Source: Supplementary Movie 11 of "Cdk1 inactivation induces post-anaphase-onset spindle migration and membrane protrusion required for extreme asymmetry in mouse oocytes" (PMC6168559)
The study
The authors film mouse oocytes in the first meiotic division at high time resolution, and use small-molecule inhibitors to ask how cell-cycle regulators relate to the behaviour of the spindle, chromosomes and cell surface around polar body formation.

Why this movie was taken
It is one of the inhibitor experiments. A live, denuded oocyte from a B6CBAF1 mouse was treated with APCIN, an inhibitor of the anaphase-promoting complex (APC; added at 4 h after germinal vesicle breakdown, 150 µM), followed by flavopiridol, a Cdk1 inhibitor (5 µM). The exact time of flavopiridol addition in this movie is not stated in the text available; it is probably about 6 h. Green is SiR-Tubulin (microtubules, spindle); red is H2B-RFP (chromosomes). These are maximum projections of a confocal stack (3.5 µm steps over 50 µm) merged with brightfield, which shows the whole oocyte. Single panel. The clock is hours:minutes after germinal vesicle breakdown, 06:00 to 09:40, one frame per 5 min. No scale bar is noted.

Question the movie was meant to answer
When Cdk1 is inhibited while the APC is also inhibited, what happens, if anything, to the spindle, chromosomes and oocyte outline, and when?

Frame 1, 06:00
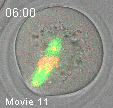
This mouse oocyte is in meiosis I, a very unequal division meant to expel half of each homologous pair into a tiny polar body while the egg keeps nearly all the cytoplasm. A microtubule spindle assembled without centrioles holds the paired chromosomes, and in mouse oocytes actin carries it to the cortex. Normally the APC then marks securin and cyclin B1 for destruction: losing securin frees separase to cut the cohesin joining homologues, while losing cyclin B1 lowers Cdk1 activity. APCIN should restrain both steps, and flavopiridol lowers Cdk1 activity directly, so the experiment asks which exit events need only a fall in Cdk1.

The chromosomes are still in a metaphase-like state. SiR-Tubulin shows a long bipolar spindle lying obliquely, already off-centre, with one pole just beneath the cortex and the other deep in the cytoplasm. Most H2B-RFP chromatin forms one broad mass at mid-spindle, so homologues have not separated as two sets. Small H2B spots in both half-spindles, one at the cortical pole, are probably chromosomes that failed to align or left the plate, though the projection cannot settle this. The surface is smooth, with no furrow or polar body, but one flank is flattened and the outline tapers over the cortical pole, rising about a tenth of the oocyte's radius above a circular outline. The cortex may therefore already be starting to respond.

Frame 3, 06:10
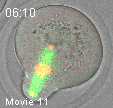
The oocyte has begun a polar-body-like protrusion while its homologues remain together, so the cortex is behaving as in meiotic exit without anaphase chromosome separation. The surface over the cortical pole is already drawn to a blunt point at 06:05, and by 06:10 it is a rounded bulge with indented shoulders on both sides. This fits Cdk1 having just been inhibited, which probably releases actomyosin contractility: a tightening ring of cortex would squeeze cytoplasm into the softer cap. Actin and myosin are not labelled here.

The spindle moves outward by about the same distance at both poles and barely changes length, so it is shifting as a unit rather than pushing the bulge out by anaphase elongation. Actin-driven transport or cytoplasmic flow into the bulge could carry it.

The main H2B mass travels with the spindle, becoming more compact but not splitting, consistent with cohesin still intact. The small H2B spots now sit at both poles, the deep one at the very tip.

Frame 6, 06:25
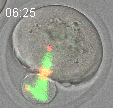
The oocyte is now dividing its cytoplasm without dividing its chromosomes: the cortex has gone on to cytokinesis while the homologues stay in one mass. The neck sharpens by 06:15, closes to about the spindle's width by 06:20, and by 06:25 pinches a nearly round polar body against the chromatin. That speed suits an actomyosin ring, probably released by low Cdk1 and positioned by the spindle midzone or chromatin.

The main H2B mass narrows and straddles the neck, with a small part reaching into the polar body. Squeezing by the furrow explains this better than anaphase, since no two sets move apart; whether the ring has closed is unclear in projection.

The two half-spindles now differ. The outer one splays sideways, its H2B spot carried toward the polar body's flank, perhaps because microtubules buckle in the small compartment. The inner one thins and its microtubules retreat from the pole, leaving that H2B spot behind almost in place, possibly early disassembly.

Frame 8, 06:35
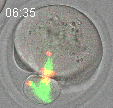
The furrow is now biting into chromatin that has not been resolved into two sets. The H2B-RFP mass becomes an hourglass, its waist at the neck: a broad part stays in the oocyte and a smaller part extends further into the polar body, still joined by H2B signal at 06:35. Because the two parts stay against the neck rather than travelling poleward, this looks like constriction around linked homologues, not delayed anaphase. The furrow may be cutting or trapping them.

The inner half-spindle keeps shortening and tapers to a cone, while the outer one stays dense. The deep H2B spot now follows the retreating tip toward the neck. My earlier picture of it being left behind therefore no longer holds; it is probably still tethered by microtubules too sparse to see, though cytoplasmic flow could also carry it.

On both sides of the polar body, the oocyte's surface swells into a smooth, granule-free rim. Similar clear shoulders border the furrow in the study's untreated and flavopiridol-only oocytes, so this is probably ordinary cortical deformation during furrowing rather than an effect of APC inhibition. A bleb, with membrane lifted by a strongly contracting cortex, remains possible because brightfield focus blurs the edge.

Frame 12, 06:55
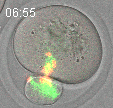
Cytokinesis is now dividing the H2B-RFP mass into an oocyte part and a polar-body part, still without a coordinated anaphase. By 06:55 the furrow has narrowed the chromatin to a waist about half as wide as the masses on either side. From 06:50 the oocyte part also stretches inward along the remaining half-spindle, one lobe leading, while the polar-body part stays flattened against the neck. My earlier argument that neither part moves poleward is therefore weaker. Kinetochore microtubules may be pulling in chromosomes freed by cutting, or some cohesin may have been lost; H2B cannot tell which. One-sided motion with a bridge still favours forced partition.

The inner half-spindle has stopped shrinking. SiR-Tubulin there is shortest at 06:40, then lengthens and widens again through 06:55 as chromatin spreads along it, so microtubules are regrowing despite the Cdk1 inhibitor. Chromatin entering this region may promote that assembly. The outer half-spindle dims slightly by 06:55 and turns to lie across the polar body, its sparse arm still reaching the flank H2B spot. The deep spot has stopped retreating.

The clear rim beside the polar body is gone by about 06:50, as is the ruffled margin on its other side. The cortex has probably relaxed after a brief contraction.

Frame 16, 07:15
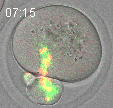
The chromatin is now spreading toward both poles, but as scattered clumps rather than two synchronous sets. In the polar body, H2B-RFP reaches outward along the spindle by 07:05, and one clump is near the outer end by 07:10 and at its tip by 07:15. In the oocyte, more H2B joins the deep spot, which shifts further inward. Much chromatin stays at the neck, continuous across a waist that has not narrowed further. The one-sided motion I used to favour forced partition therefore no longer holds: kinetochore microtubules are probably pulling on both sides. The clumps could be whole bivalents, torn fragments or homologues freed by some separase activity.

The inner half-spindle continues to lengthen, with tubulin reaching past the deep H2B, so low Cdk1 has not produced steady disassembly.

The polar body also bulges around its flank H2B spot from 07:05, forming a lobe holding tubulin with a sharp boundary by 07:10. Chromatin near mouse oocyte cortex is known to induce local cortical remodelling through Ran-GTP [PMC3690527], but a bleb remains possible.

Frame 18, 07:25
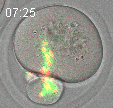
The chromosomes are now travelling one by one along the remaining microtubules, so their movement still looks unlike a coordinated anaphase. In the oocyte, the deep H2B-RFP mass resolves into two clumps by 07:20. The leading one continues inward, with SiR-Tubulin extending past it, and the rest trail behind as a string. If most cohesin had been cut together, I would expect two compact sets; this stagger fits attachments being pulled or released at different times. Clump size cannot tell us whether these are bivalents, homologues or fragments.

The polar-body half-spindle is fanning out rather than narrowing to one pole. Its outer H2B clump swings sideways, and another appears at the opposite corner by 07:20. Mouse oocyte poles, built from many microtubule-organising centres without centrioles, may be splitting here in the cramped compartment.

Chromatin remains on both sides of the neck with H2B signal between, so the furrow may still not be able to seal. The side lobe shrinks to a wedge but keeps tubulin.

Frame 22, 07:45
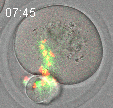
The chromosomes' spread is now stalling, leaving a drawn-out string rather than two sets gathered at poles. In the oocyte, the leading H2B-RFP clump creeps only slightly further inward and the others nearly keep their order and spacing. SiR-Tubulin around them looks looser and more frayed near the neck although it covers no less area, so pulling may weaken as microtubules lose bundling rather than through net loss. The H2B mass at the neck has not moved off, fitting chromosomes still linked or trapped by the furrow.

In the polar body, the outward spread I described at 07:15 has reversed. From 07:30 the spindle draws back toward the neck and broadens along it, with one H2B clump ending beside a dense tubulin focus. This could be collapse of a poorly anchored spindle, or the polar body tilting so that its length is foreshortened. Two overlapping outlines at 07:45 show that its compartments lie partly over one another, which favours some tilt.

The side lobe widens from 07:40 and its edge now crosses the polar body's flank as a dark boundary. Its H2B becomes a distinct clump, so the lobe probably holds a stray chromosome with a few microtubules. Whether it has pinched off is unclear.

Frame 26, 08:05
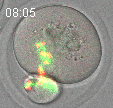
The chromosomes in the oocyte have stopped dispersing and are now regrouping. The leading H2B-RFP clumps go no deeper; the two at the tip shift from single file to side by side, while the middle ones draw into a broader cluster by 08:00. SiR-Tubulin packs more densely around these groups by 08:05, so the fraying I described at 07:45 was not steady disassembly. Microtubules probably still gather chromosomes locally without carrying them to a shared pole. The neck chromatin narrows into a column that remains in place, suggesting it is still trapped or linked.

In the polar body, the spindle divides into two unlike parts. A compact tubulin focus with H2B moves to the flank by 07:55, and H2B then flanks it on two sides, while a broader, smoother tubulin sheet remains against the neck and opposite flank. The side lobe's dark inner boundary persists between these two parts through 08:05, so the focus now lies in or over the lobe. Either contraction is dividing the polar body's microtubules and chromosomes between compartments, or polar-body rotation is superimposing them in projection.

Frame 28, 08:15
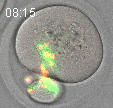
The polar body's flank has resolved into two compartments, with one chromosome-bearing piece now apparently budded off. At 08:10 the two H2B-RFP clumps there move apart while SiR-Tubulin stays mostly with the deeper one. By 08:15 the other clump, with only a little tubulin, sits in a small rounded body outside the polar body's outline. Chromatin near the cortex could have induced this bud, with local contraction narrowing its base, but a thin stalk may remain. The oocyte also shifts and its focal plane changes at 08:15, so a tilt may have exposed a separation made earlier.

In the oocyte, the chromosome clumps keep their order within the tubulin, and the neck chromatin still reaches toward the polar body. The regrouping has paused without resolving the bridge.

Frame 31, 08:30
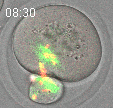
The oocyte's microtubules are gathering most of the inner chromosomes into a compact, spindle-like body. One deep H2B-RFP clump joins the central group by about 08:25, leaving another at the edge. By 08:30 SiR-Tubulin forms a dense oblique mass around the group. The neck column remains a separate chromatin group, but a weaker strand of tubulin still links it to the spindle-like body, so those chromosomes could yet be pulled inward. Chromatin-driven nucleation and motor bundling could build this body, though whether Cdk1 activity has partly recovered is unknown. The column still reaches toward the polar body, so the bridge persists.

The small bud had not pinched off, as I suggested at 08:15: a stalk joins it to the polar body at 08:20, and it draws back against that body by 08:30, probably by cortical retraction, although tilt may contribute.

In the polar body, the boundary along the flank disappears by 08:20, leaving the flank clump inside one rounded compartment; the earlier partition was therefore incomplete or an overlap. That clump moves toward the outer end as the tubulin around it fades slightly, while a bar-shaped H2B clump moves away from the neck into the middle by 08:25. The main tubulin sheet stays near the neck, so both chromosomes have probably lost much of their connection to it.

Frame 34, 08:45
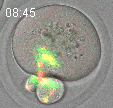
The polar body is now partitioning itself into two unequal lobes, so its cortex remains contractile long after the first furrow formed. The flank bud re-expands from 08:35, and by 08:45 a deep cleft sets off a rounded lobe with H2B-RFP at its outer edge and abundant SiR-Tubulin toward the neck. The retraction I described at 08:30 was therefore temporary or only apparent. As the main compartment becomes narrower, contraction is probably squeezing cytoplasm and microtubules into the lobe, although rotation could also be exposing a lobe that already existed. Whether the lobe has sealed is unclear.

In the oocyte, microtubules keep the central chromosomes in a compact bar-like mass, with one clump still at the deep edge. The neck column separates by 08:40 into an inner clump beside this spindle-like body and another at the neck, with tubulin between them. Inward pulling may have freed the inner clump, but chromatin still spans the neck, so the main bridge persists.

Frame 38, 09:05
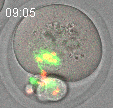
The oocyte's microtubules are capturing the stragglers, so its inner chromosomes now form a nearly complete group. The clump freed from the neck moves inward to one end of the spindle-like body, while the deep clump slides along its far side and docks by 09:05. SiR-Tubulin broadens around this enlarged group, and a thinning microtubule strand still links it to the neck. There the H2B-RFP clump stays put, probably held by the furrow or by a chromatin tether. This is gathering, not segregation: no two sets move apart.

The polar body continues to subdivide. Its side lobe narrows from 08:55 into a small rounded outer body carrying H2B and an inner part with a compact tubulin focus. Cortical constriction has probably separated that chromosome from most of its microtubules, though a stalk could persist. In the main compartment, the two outer H2B clumps draw together as the surface bulges toward the lobe around 09:00 and the whole compartment widens, so contraction-driven flow may move them, with rotation also possible.

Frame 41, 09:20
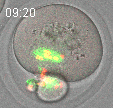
The oocyte's microtubules are reorganising the gathered chromosomes into a longer, smoother spindle-like body roughly parallel to the nearby cortex. SiR-Tubulin lengthens by about 15% from 09:05 to 09:20 without becoming narrower, while the central H2B-RFP mass and its neighbours become distinct clumps along it. Sorting and bundling of antiparallel microtubules probably drives this, though rotation in projection could add length. The deep clump I called docked at 09:05 instead slides along the far side to one end and now sits at the tubulin edge, so its attachment is probably weak or lateral. The strand to the neck thins to a faint link with a brighter end near the neck, yet the neck chromatin stays put, favouring retention by the furrow or a chromatin tether.

The polar body rounds up as its bulge subsides, suggesting cortical relaxation, and its two outer clumps shift toward the flank. In the side lobe, the chromosome-bearing body comes back against its tubulin, which now caps it, so the separation I described at 09:05 was incomplete or partly a matter of viewing angle.

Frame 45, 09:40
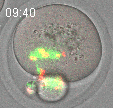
The oocyte's microtubules now hold the chromosomes in a crude bipolar arrangement rather than dividing them into two sets. The SiR-Tubulin body keeps about the same length, but its end clumps move apart while the largest H2B-RFP mass stays between them. Attachments to opposite ends could cause this, though rotation may contribute. The deep clump slips beyond the tubulin edge, supporting a weak attachment.

The neck strand that had thinned by 09:20 strengthens modestly: it reaches toward the spindle-like body throughout, and by 09:40 its neck end forms a brighter cone against the chromatin. That chromatin still does not move, so it is probably trapped or tethered.

In the polar body, microtubules broaden along the neck-facing side with H2B around them. The side lobe's H2B moves to its outer edge as tubulin dims, so microtubule contact is probably being lost.

By the end, the oocyte has a polar body but has shown no coordinated anaphase, and chromatin still spans the neck. Reduced Cdk1 activity is therefore probably enough for furrowing, but not for clean chromosome separation under APC inhibition.

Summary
In a normal meiosis I, the APC destroys securin and cyclin B1, so separase can cut cohesin while Cdk1 activity falls, coupling homologue separation to polar body formation. Here, with APCIN and flavopiridol present, the oocyte uncoupled them. At 06:00 it held a long, off-centre bipolar spindle with most H2B-RFP chromatin in one mid-spindle mass, and its outline already tapered slightly over the cortical pole. A bulge formed there by 06:10, and the neck narrowed against unseparated chromatin by 06:25. The furrow then squeezed that mass to a narrow waist by 06:55, probably through actomyosin contraction, which is unlabelled. From about 06:50 to 07:45, clumps spread raggedly into both compartments, probably drawn by microtubules, then stalled. The half-spindle left in the oocyte shrank until 06:40, then regrew as chromosomes spread along it. From 08:00 its microtubules regathered the oocyte's chromosomes, giving a compact spindle-like body by 08:30 and a longer one by 09:20. Meanwhile, the polar body formed a chromosome-bearing side lobe. At 09:40 chromatin still spanned the neck.

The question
The movie answers partly. The oocyte outline changed first (taper at 06:00, bulge and neck by 06:25), the furrow constricted the chromatin next (06:25 to 06:55), and irregular dispersal followed, with no coordinated anaphase. The spindle moved outward without clearly elongating, lost most of its inner half, then regrew and reorganised inside the oocyte. The frames at 06:00, 06:10, 06:25, 06:40 and 09:40 show this best. The study's flavopiridol-only oocyte also bulged by 06:10, but its chromosomes parted into two sets. Low Cdk1 activity thus appears sufficient for polar-body-like cytokinesis under APC inhibition, but not for orderly segregation. The similar timing suggests flavopiridol was added near 06:00, but the exact delay cannot be measured. One oocyte without an APCIN-only control, Cdk1 or securin readout cannot exclude residual APC activity or off-target effects of flavopiridol.

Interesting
First, the oocyte regrew microtubules after their initial loss (from 06:45) and built a spindle-like body (08:30 to 09:40). In another of the study's oocytes, given flavopiridol alone at 4 h, the oocyte side instead lost visible microtubules and its chromatin rounded into a ball. Cdk1 activity may have partly recovered here, perhaps because cyclin B1 was retained, or chromatin may support assembly at low Cdk1. I am confident of the regrowth, not the cause; a Cdk1 activity sensor and flavopiridol washout or re-addition would test it.

Second, chromosomes dispersed singly, possibly as intact bivalents, torn fragments or homologues freed by leaky separase. In mouse meiosis I either securin or cyclin B1–Cdk1 alone can hold separase off [PMC12017502], so a leak would imply that some securin was lost despite APCIN. The stagger is clear, but its cause is not. Labelled kinetochores, chromosome spreads, a separase sensor and furrow inhibition would distinguish these.

Third, the polar body extruded a side lobe around a stray chromosome, apparent at 07:10, 08:45 and 09:40. Cortical chromatin may induce local protrusion through Ran-GTP, which remodels the cortex near chromosomes in mouse oocytes [PMC3690527], though a bleb could have captured it. I am fairly sure of the lobe, unsure of its trigger or sealing. Membrane and actin labels, dominant-negative Ran and photobleaching across the stalk would test these.

